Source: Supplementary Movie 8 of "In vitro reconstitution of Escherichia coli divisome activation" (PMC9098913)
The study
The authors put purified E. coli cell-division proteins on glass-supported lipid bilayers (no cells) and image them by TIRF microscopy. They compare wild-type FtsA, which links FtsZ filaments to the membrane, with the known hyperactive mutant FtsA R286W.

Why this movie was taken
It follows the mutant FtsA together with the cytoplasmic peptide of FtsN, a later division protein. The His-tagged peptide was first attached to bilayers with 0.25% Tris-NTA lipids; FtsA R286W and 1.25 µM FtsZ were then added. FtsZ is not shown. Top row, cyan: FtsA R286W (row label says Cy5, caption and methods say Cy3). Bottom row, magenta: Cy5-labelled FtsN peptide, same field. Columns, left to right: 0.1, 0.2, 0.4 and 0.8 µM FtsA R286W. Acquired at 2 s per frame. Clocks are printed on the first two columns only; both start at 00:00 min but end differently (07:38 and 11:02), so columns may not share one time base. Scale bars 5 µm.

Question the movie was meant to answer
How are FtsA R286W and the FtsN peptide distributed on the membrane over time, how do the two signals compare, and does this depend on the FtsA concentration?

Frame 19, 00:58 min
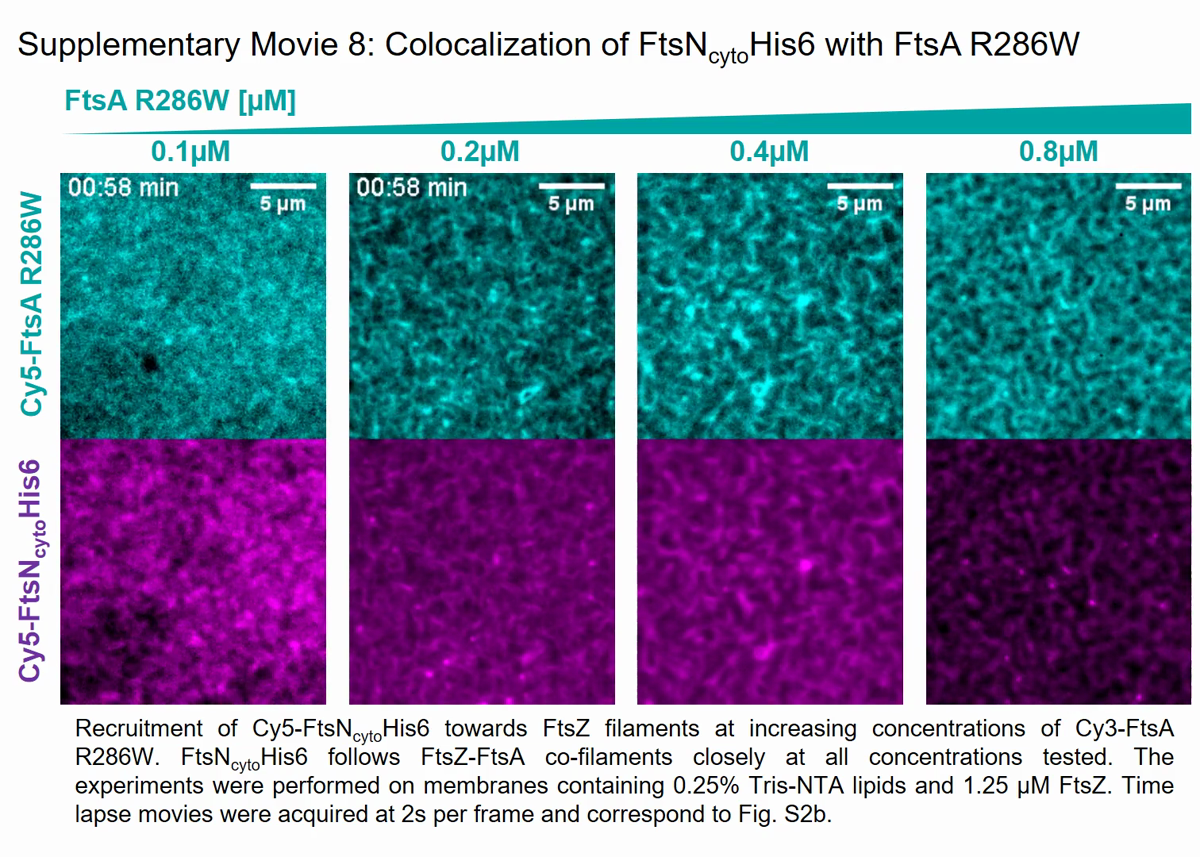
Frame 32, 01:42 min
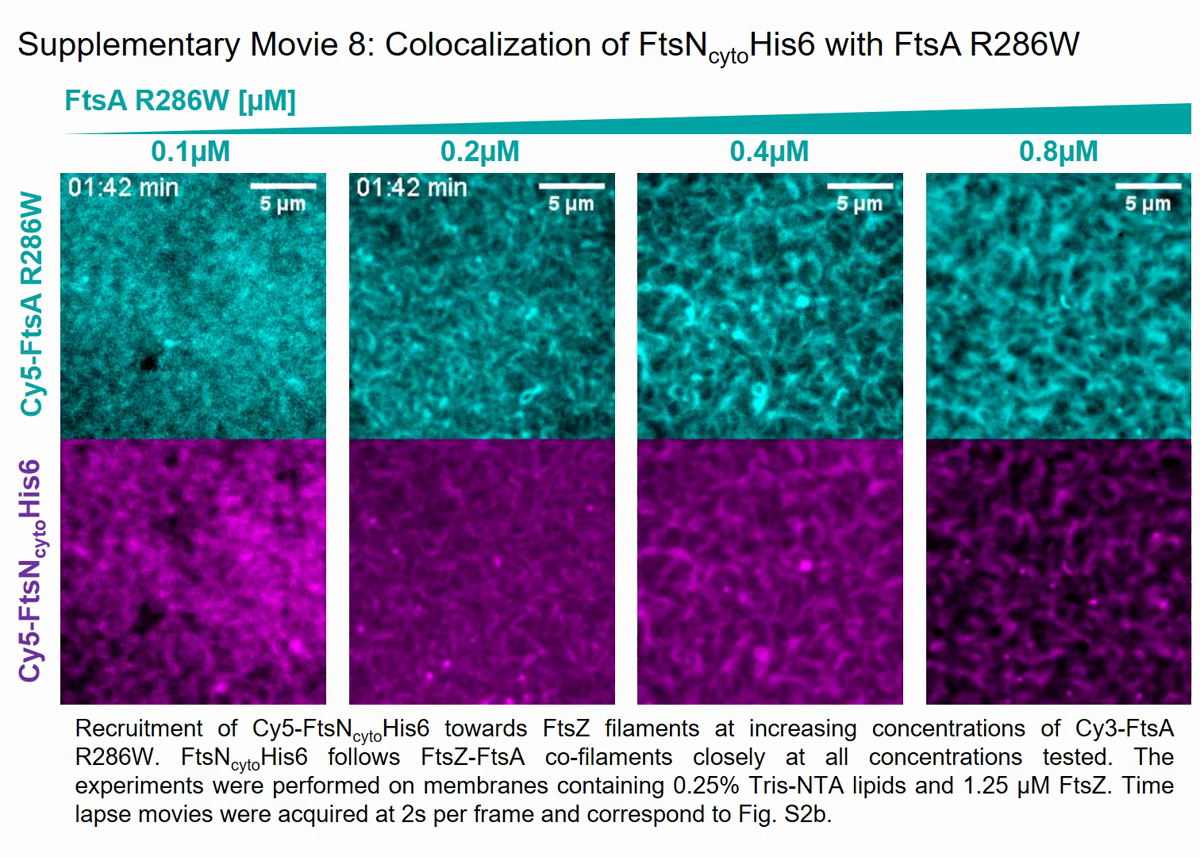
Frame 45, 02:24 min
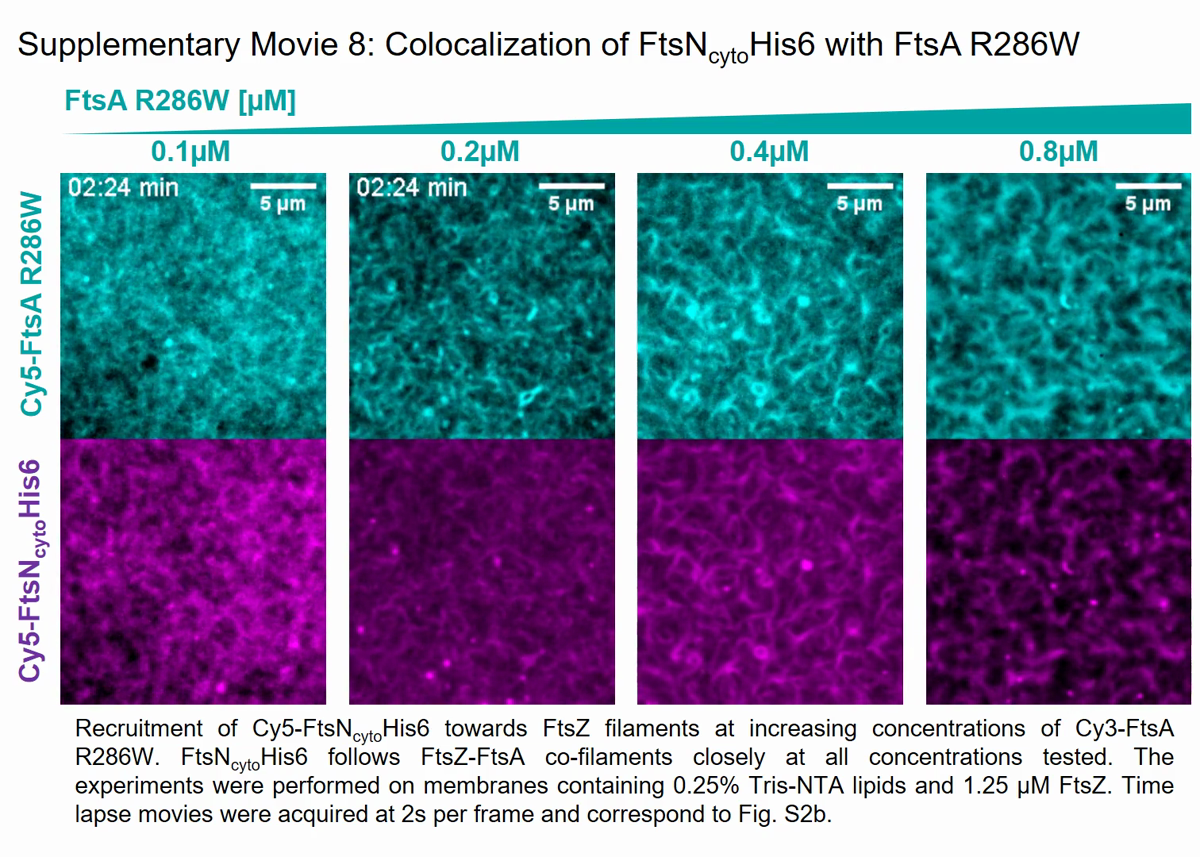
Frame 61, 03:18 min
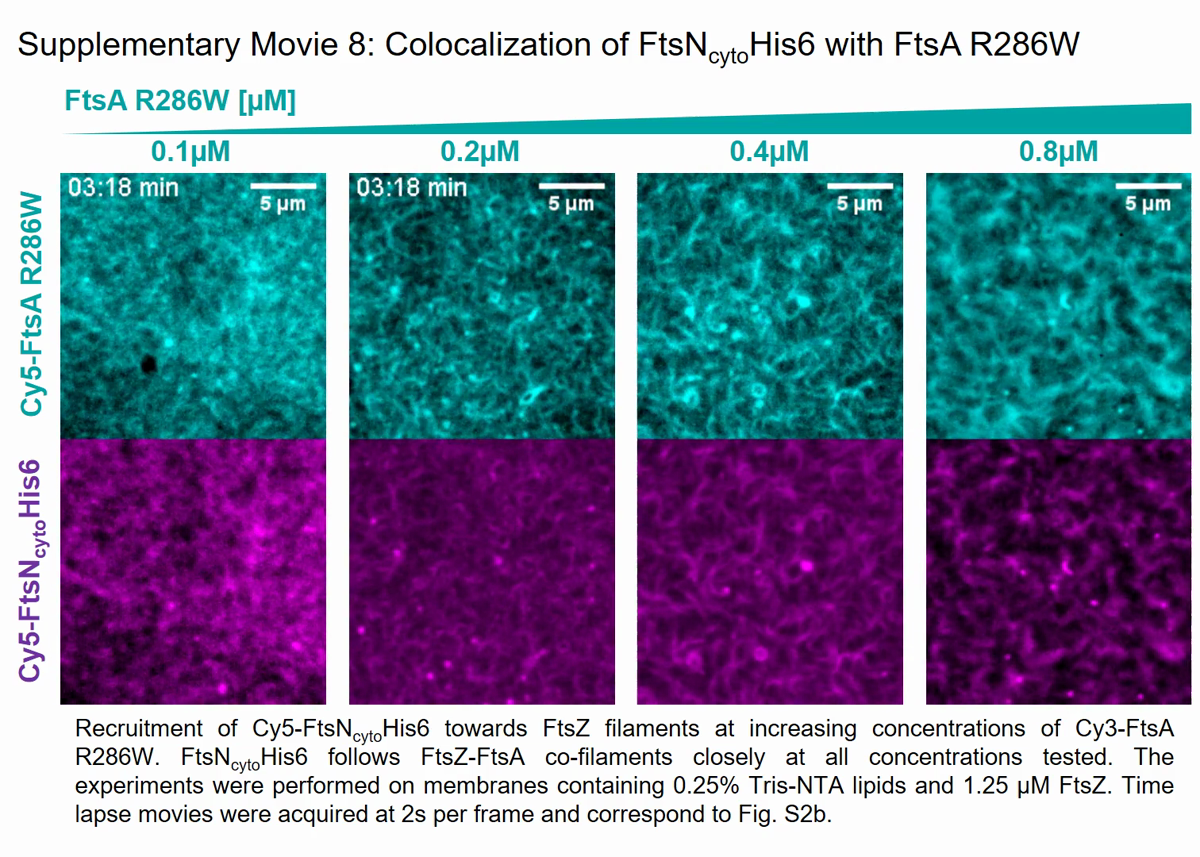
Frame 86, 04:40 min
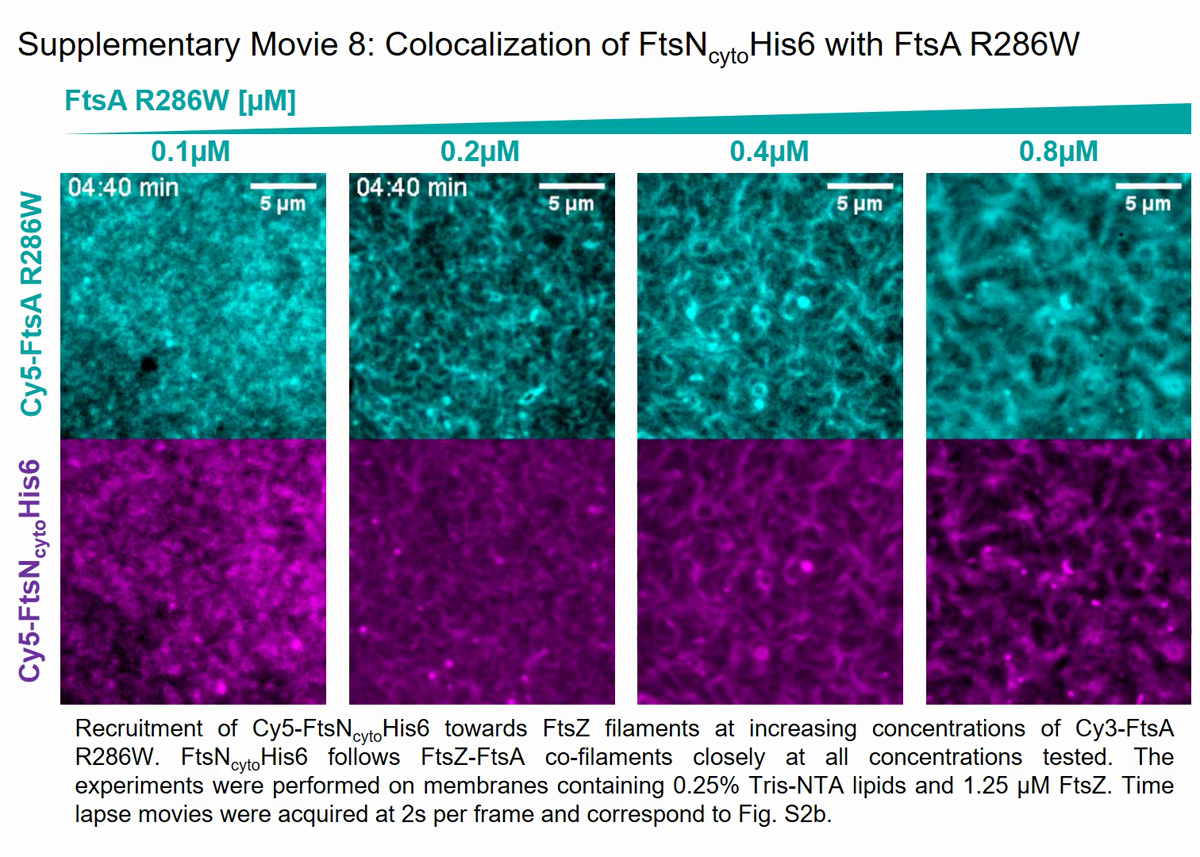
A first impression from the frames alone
Network lifetime lengthens with FtsA R286W dose, and the FtsN peptide pattern ages at nearly the same pace. The earlier notes measured how much of the FtsA pattern survives 30 s: about a third at 0.1 µM, under half at 0.2, two thirds at 0.4 and four fifths at 0.8. The peptide pattern aged alike. The background asks only about co-distribution, so a dose-dependent slowing of renewal is an extra result. Inference: with FtsZ fixed at 1.25 µM, more FtsA may bundle filaments, add membrane attachment points or stabilise filaments, while individual subunits may still treadmill at normal speed inside longer-lived bundles. In the cell this would let the FtsA:FtsZ ratio set how long an FtsN-bearing site lasts. The caveat is that coarser or blurrier patterns decorrelate more slowly, and 0.8 µM has the coarsest pattern and visible focus drift.

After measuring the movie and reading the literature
Longer-lived networks at higher FtsA: one-field effect
In this one movie the protein network renews more slowly at each higher dose of FtsA R286W, but neither of two sister movies with the same mutant nor the paper's own replicate curves show that stepwise order, so it is more likely variation between single fields than a general dose effect.

What speaks against a dose law comes first. The four-step order seen in Movie 8 appears in 0 of 2 other R286W series, and the paper's replicate curves do not show it. The decisive test, replicate fields at each dose with peptide and labelled FtsA, cannot be run from these files.

FtsA holds FtsZ filaments on the membrane, and the FtsN peptide binds FtsA. The first reader saw the network last longer at higher FtsA R286W. In Movie 8 this is real: the FtsA pattern surviving 30 s is 0.35, 0.45, 0.65 and 0.81 from 0.1 to 0.8 µM, and the peptide gives 0.30, 0.50, 0.69 and 0.79. The order holds in three successive windows, after re-registering frames, and at two fixed spatial frequencies where steady blur cancels. At the coarsest frequency, 0.1 and 0.2 µM do not separate, and by 4 min the order is gone.

Each dose is one field. Movie 6 uses the same mutant, peptide, lipids and FtsZ; its FtsZ network survives at 0.81, 0.87, 0.86 and 0.86. The 0.1 µM field there is as persistent as the 0.8 µM field here. Movie 3, without peptide, gives 0.48, 0.85, 0.69 and 0.68, slowest at 0.2 µM. The method is not blind: it recovers the published greater persistence of R286W over WT, and the slowing by peptide at 0.4 µM. I infer that differences between samples produced most of the neat series; what those differences are is untested.

The source paper plots FtsZ autocorrelation for R286W at all four doses (Fig. 1i, n = 7/7/6/6). The means coincide at 1 min and later are not in dose order. For WT, more FtsA slightly speeds reorganisation, without a significant change in treadmilling velocity or turnover. A persistence dose series with peptide was not found; the supplementary figures were not available.

One contrary pattern stays. At 30 s the 0.1 µM field is the least persistent in 4 of 4 comparison movies, two mutant and two WT, though by only 0.05 in Movie 6. A minimum anchor density would fit, but the Fig. 1i 0.1 µM mean for R286W is among the most persistent, so I give this about one chance in eight.

That peptide and FtsA age alike follows from their overlap (0.78-0.93) and from the co-filaments the paper reports. Bundling, extra anchors and normal treadmilling inside long-lived bundles are the first reader's inferences; nothing here measures them. A slower network with unchanged treadmilling would resemble the ZapA result.

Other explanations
1. Threshold: too few anchors at 0.1 µM make a faster-renewing network, plateau above. For: 0.1 µM lowest at 30 s in 4 of 4 comparison movies. Against: Fig. 1i, where the R286W 0.1 µM mean is among the most persistent, and WT 0.1-0.2 µM decays more slowly than 0.4-0.8 µM; small gap in Movie 6. About 15%.
2. Graded dose-dependent stabilisation over 0.1-0.8 µM (bundling, anchors). For: order in both channels and at the two finer matched scales in Movie 8. Against: 0 of 2 other R286W series and Fig. 1i. About 10%. Mechanism untested.
3. Coarseness or defocus alone. For: the 0.8 µM spectral centroid falls 0.58 to 0.49 cycles/µm and the field looks blurred. Against: order persists at fixed spatial frequency and in the first, sharper window. Focus change over time does not cancel fully, so it may add. About 5% as sole cause.
4. Noise at low signal: 3.3 s correlation is 0.90-0.98 and was divided out. Drift: excluded.
5. Cy3-to-Cy5 bleed-through making the channels age alike: not testable without a single-dye control.

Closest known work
Nearest: PMC9098913 (source, opened): same assay, same persistence measure, R286W at the same four doses without peptide, replicated; no rise with dose. Peptide slows the network at 0.4 µM. Left as new: only a dose series with peptide, which did not reproduce (Movie 6).
PMC6917738 (opened, matching passages): ZapA dose makes FtsZ reorganisation about 4-fold slower, switch-like near 1 µM, treadmilling velocity unchanged. Same method and kind of effect; different partner.
PMC10709145 (opened, matching passages): FtsZ density at constant FtsA changes organisation; recovery half-time rises to around 15 s at similar treadmilling velocity. Different variable.
Not opened, abstracts only: PMC5508204 (WT FtsA minirings antagonise FtsZ bundling), PMC5473857 (FtsA* stabilises FtsZ-GDP minirings), PMC7613929 (FtsN tail and FtsA double filaments).

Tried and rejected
Blur or scale mismatch as sole cause: rejected by matched-frequency decay. Drift: rejected by re-registering pairs. Frozen frames, saturation, low signal: excluded or too small. Subtracting each window's mean: uninformative, since about 130 s windows push the 30 s residual to near zero by construction. Unfiltered correlation: reported as contrary, but not relied on because of uneven background at 0.1 µM. Movie 7 as support: rejected, fixed specks on a uniform layer. Peptide values in Movie 6: inflated by fixed aggregates, so its FtsZ channel carries the comparison. Movie 5 output was cut off; its values are from checks.

